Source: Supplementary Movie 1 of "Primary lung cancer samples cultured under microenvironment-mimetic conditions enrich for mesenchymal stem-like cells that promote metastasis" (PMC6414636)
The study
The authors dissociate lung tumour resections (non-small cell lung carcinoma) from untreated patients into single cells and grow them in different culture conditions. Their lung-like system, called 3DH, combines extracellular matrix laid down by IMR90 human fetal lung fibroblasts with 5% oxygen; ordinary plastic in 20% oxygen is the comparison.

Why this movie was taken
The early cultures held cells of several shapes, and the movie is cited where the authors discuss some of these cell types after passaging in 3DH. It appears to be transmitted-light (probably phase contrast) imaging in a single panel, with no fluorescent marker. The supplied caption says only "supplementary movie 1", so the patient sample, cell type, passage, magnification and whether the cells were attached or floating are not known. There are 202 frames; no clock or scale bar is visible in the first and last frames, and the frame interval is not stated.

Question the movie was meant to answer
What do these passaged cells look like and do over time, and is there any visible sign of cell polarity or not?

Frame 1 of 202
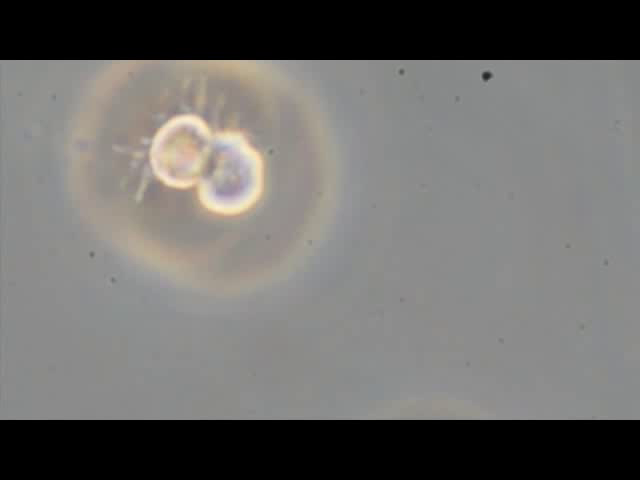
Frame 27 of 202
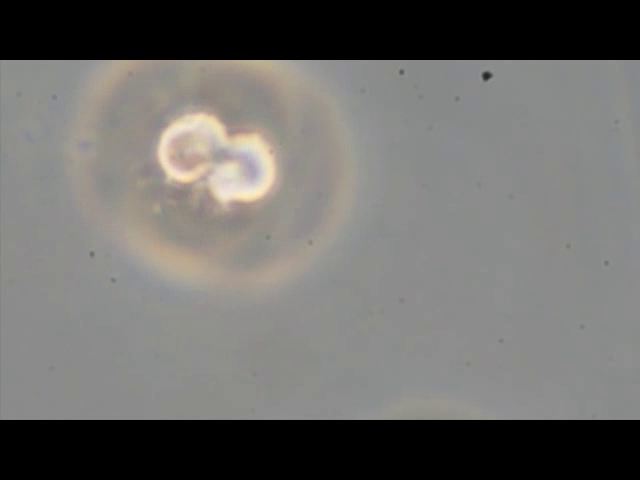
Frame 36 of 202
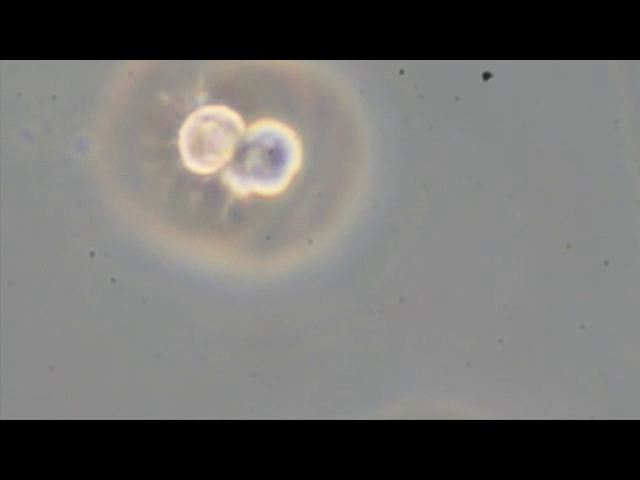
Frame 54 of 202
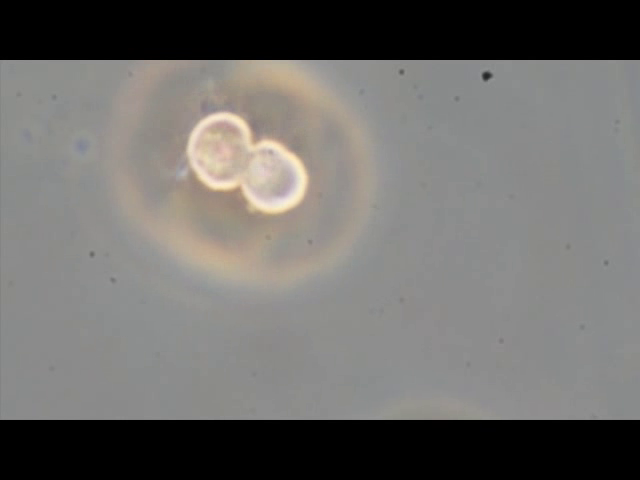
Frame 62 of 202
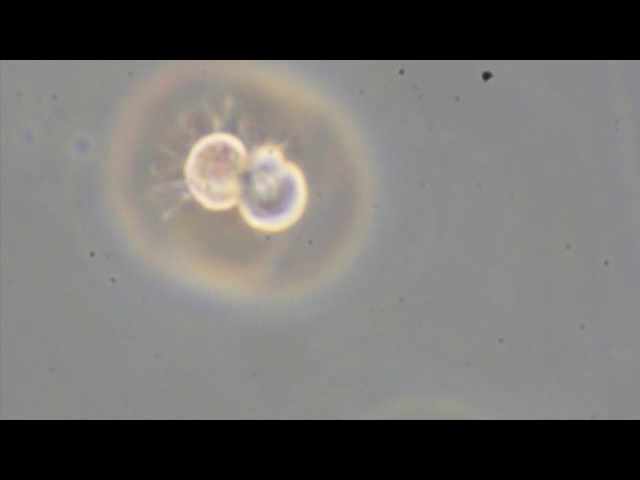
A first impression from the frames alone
Probable motile multiciliated airway cells persisting in a passaged tumour culture. Seen: flexible strands bend, bunch and splay with a recurring spacing of about six frames, on a pair that turns and travels. The longest strands reach roughly 0.6-0.7 of a cell diameter, plausible for airway cilia on a rounded cell. Established: airway multiciliated cells are terminally differentiated, do not normally multiply on passage, and commonly need air-liquid interface or similar conditions to form; normal airway epithelium often contaminates lung tumour cultures. Inference: if the movie really shows passaged cells, either original ciliated cells survived dissociation and passage, or progenitors made new ones under submerged matrix and low-oxygen conditions. The second would be notable. Ciliation suggests normal epithelium more than typical NSCLC, but rare ciliated lung tumours exist, and a single movie cannot decide.

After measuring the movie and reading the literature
Beating airway-type cilia on cells in tumour culture
In one film, a single floating pair of cells from a lung-tumour culture rolls and swims with hair-like strands that look like beating cilia; the pair is most likely normal airway lining carried over from the tissue, but no stain tests this.

First, the limits. This is one pair of cells in one clip. No ciliary stain, tumour genotype, lineage label or frame interval exists, so what the strands are made of and where the cells came from are untested.

What is seen is clear. A strand detector finds at least one strand on the left cell's outer arc in 202 of 202 frames, and none in moving background. The right cell carries strands on a raised patch in 65 of 71 frames when that patch is on top. Strands also register beneath both cells in nearly half the frames, so a strictly one-sided tuft is not shown; only the right cell's far end is plainly bare. Strands reach about half to two-thirds of a cell diameter.

The six-frame rhythm holds for the left cell. Its fringe loses its shape and regains it at lag six (p = 0.005 against red noise), with a peak at five to seven frames in 5 of 6 blocks and none in either control. The left side alone is marginal (p = 0.055), and the right cell's own rhythm is not established (p = 0.08). Simple spectra are contaminated by body wobble.

The pair rolls about three times, once every 61-65 frames, and loops 2.3 cell diameters across the field, while fixed specks stay put. Multiciliated swimmers in simulations usually spin on helices (PMC8187229). I put motile multiciliated cells at 93%, as inference.

The paper cites the movie for cells that 'maintained their in-vivo cell polarity characteristics upon passaging in 3DH'. It claims persistence; I found no mention of cilia. None of Figures 1-6 or Figs S1-S2 shows these cells. That they were passaged rests on that sentence.

Carry-over is the ordinary explanation. Normal airway epithelium is a known passenger in NSCLC cultures and yields ciliated cells when differentiated (PMC5969061). Bronchial spheroids keep beating to 8 days (PMC2214730), about when first 3DH passage occurred. Five per cent oxygen disfavours making new ones (PMC11759043). Against carry-over, dissociated cells are reported to lose ciliated cells. New ciliogenesis remains possible (PMC3581098), about 8%.

What is left as new is small: the authors' 'polarity' movie appears to show motile cilia on one pair of probably normal airway cells.

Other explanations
1. New ciliated cells made from basal progenitors in 3DH: about 10%. For: tumour-derived basal cells yield acetylated-tubulin-positive cells under differentiation conditions; beating monolayers appeared under liquid in 6-14 days from adenoid explants (PMC3581098). Against: low oxygen, serum medium, no marker or time course.

2. Clip from fresh or unpassaged cells, so persistence after passage not shown: about 20%, overlapping with carry-over. For: floating pair, no metadata. Against: authors cite it for passaged cells.

3. Ciliated tumour cell: about 3%. For: ciliated muconodular papillary tumours exist (abstracts). Against: rare, usually benign.

4. Ciliate or flagellate contaminant: about 4%. For: confusion with detached ciliated cells is recorded in both directions (PMC4077114); no scale bar; strands on more than one face of each cell. Against: two joined rounded cells with a raised fringe-bearing patch.

5. Filopodia, retraction fibres or blebs: about 3%. For: frame interval unknown. Against: recurrent bending with rolling and travel.

6. Drift, flow or compression: under 1% (background strand count 0/202).

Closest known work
NEAREST: PMC5969061 (opened): same - normal airway epithelium grown from NSCLC resections gives ciliated cells; different - 3T3 feeders plus ROCK inhibitor, then deliberate 3D differentiation, shown by staining. LEFT AS NEW: only that one pair with apparent motile cilia is filmed from a stromal 3DH culture said to be passaged.
PMC2214730 (opened): same - human bronchial ciliated cells beat in culture to 8 days; different - undissociated brushings, no passage.
PMC5364668 (opened): same - ciliated airway structures spin by their cilia; different - multicell nasal spheroids; small ones did not rotate.
PMC3581098 (opened): same - ciliated cells under liquid; different - adenoid explants.
PMC11759043 (opened): same - 5% O2 tested on human airway cells, fewer ciliated cells; different - air-liquid interface, not tumour.
PMC8187229 (opened): same - multiciliated swimmers spin on helices; different - simulation.
PMC8042017 (opened): same - normal lung epithelium takes over tumour cultures; different - organoids.
PMC4077114 (opened): ciliated cells versus protozoa; different - clinical samples.
PMC3487807 (opened): ciliated cells detach into medium; different - bovine.
PMC5568349 (abstract only): ciliated lung tumours.

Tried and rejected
Drift, flow, duplicated frames: rejected. Registration of a nearly blank background patch jumped by up to 88 px; replaced by speck tracking.
Raw annulus spectra: not accepted as proof of a beat, since a bare sector shows similar peaks.
First texture test: its shuffle limit did not allow for red noise, and its bare sector had texture almost as strong (6.3 against 7.5) and lag-4 likeness of 0.34. Replaced by a check, further from the cell with a red-noise null and same-method controls. In a check the plain maximum-correlation p value was also 0.005 for bare sector and background, so it does not discriminate; only the loss-and-return statistic does (both controls p = 1.0).
Strict one-sided tufts: not supported by the counts in a check.
The strand threshold was set on the bare far end, so its low count (19/202) is partly by design; background (0/202) is separate.
The wide ring round the pair is probably a phase-optics ghost (not proven). No Hz or micrometres per second: no clock or scale.

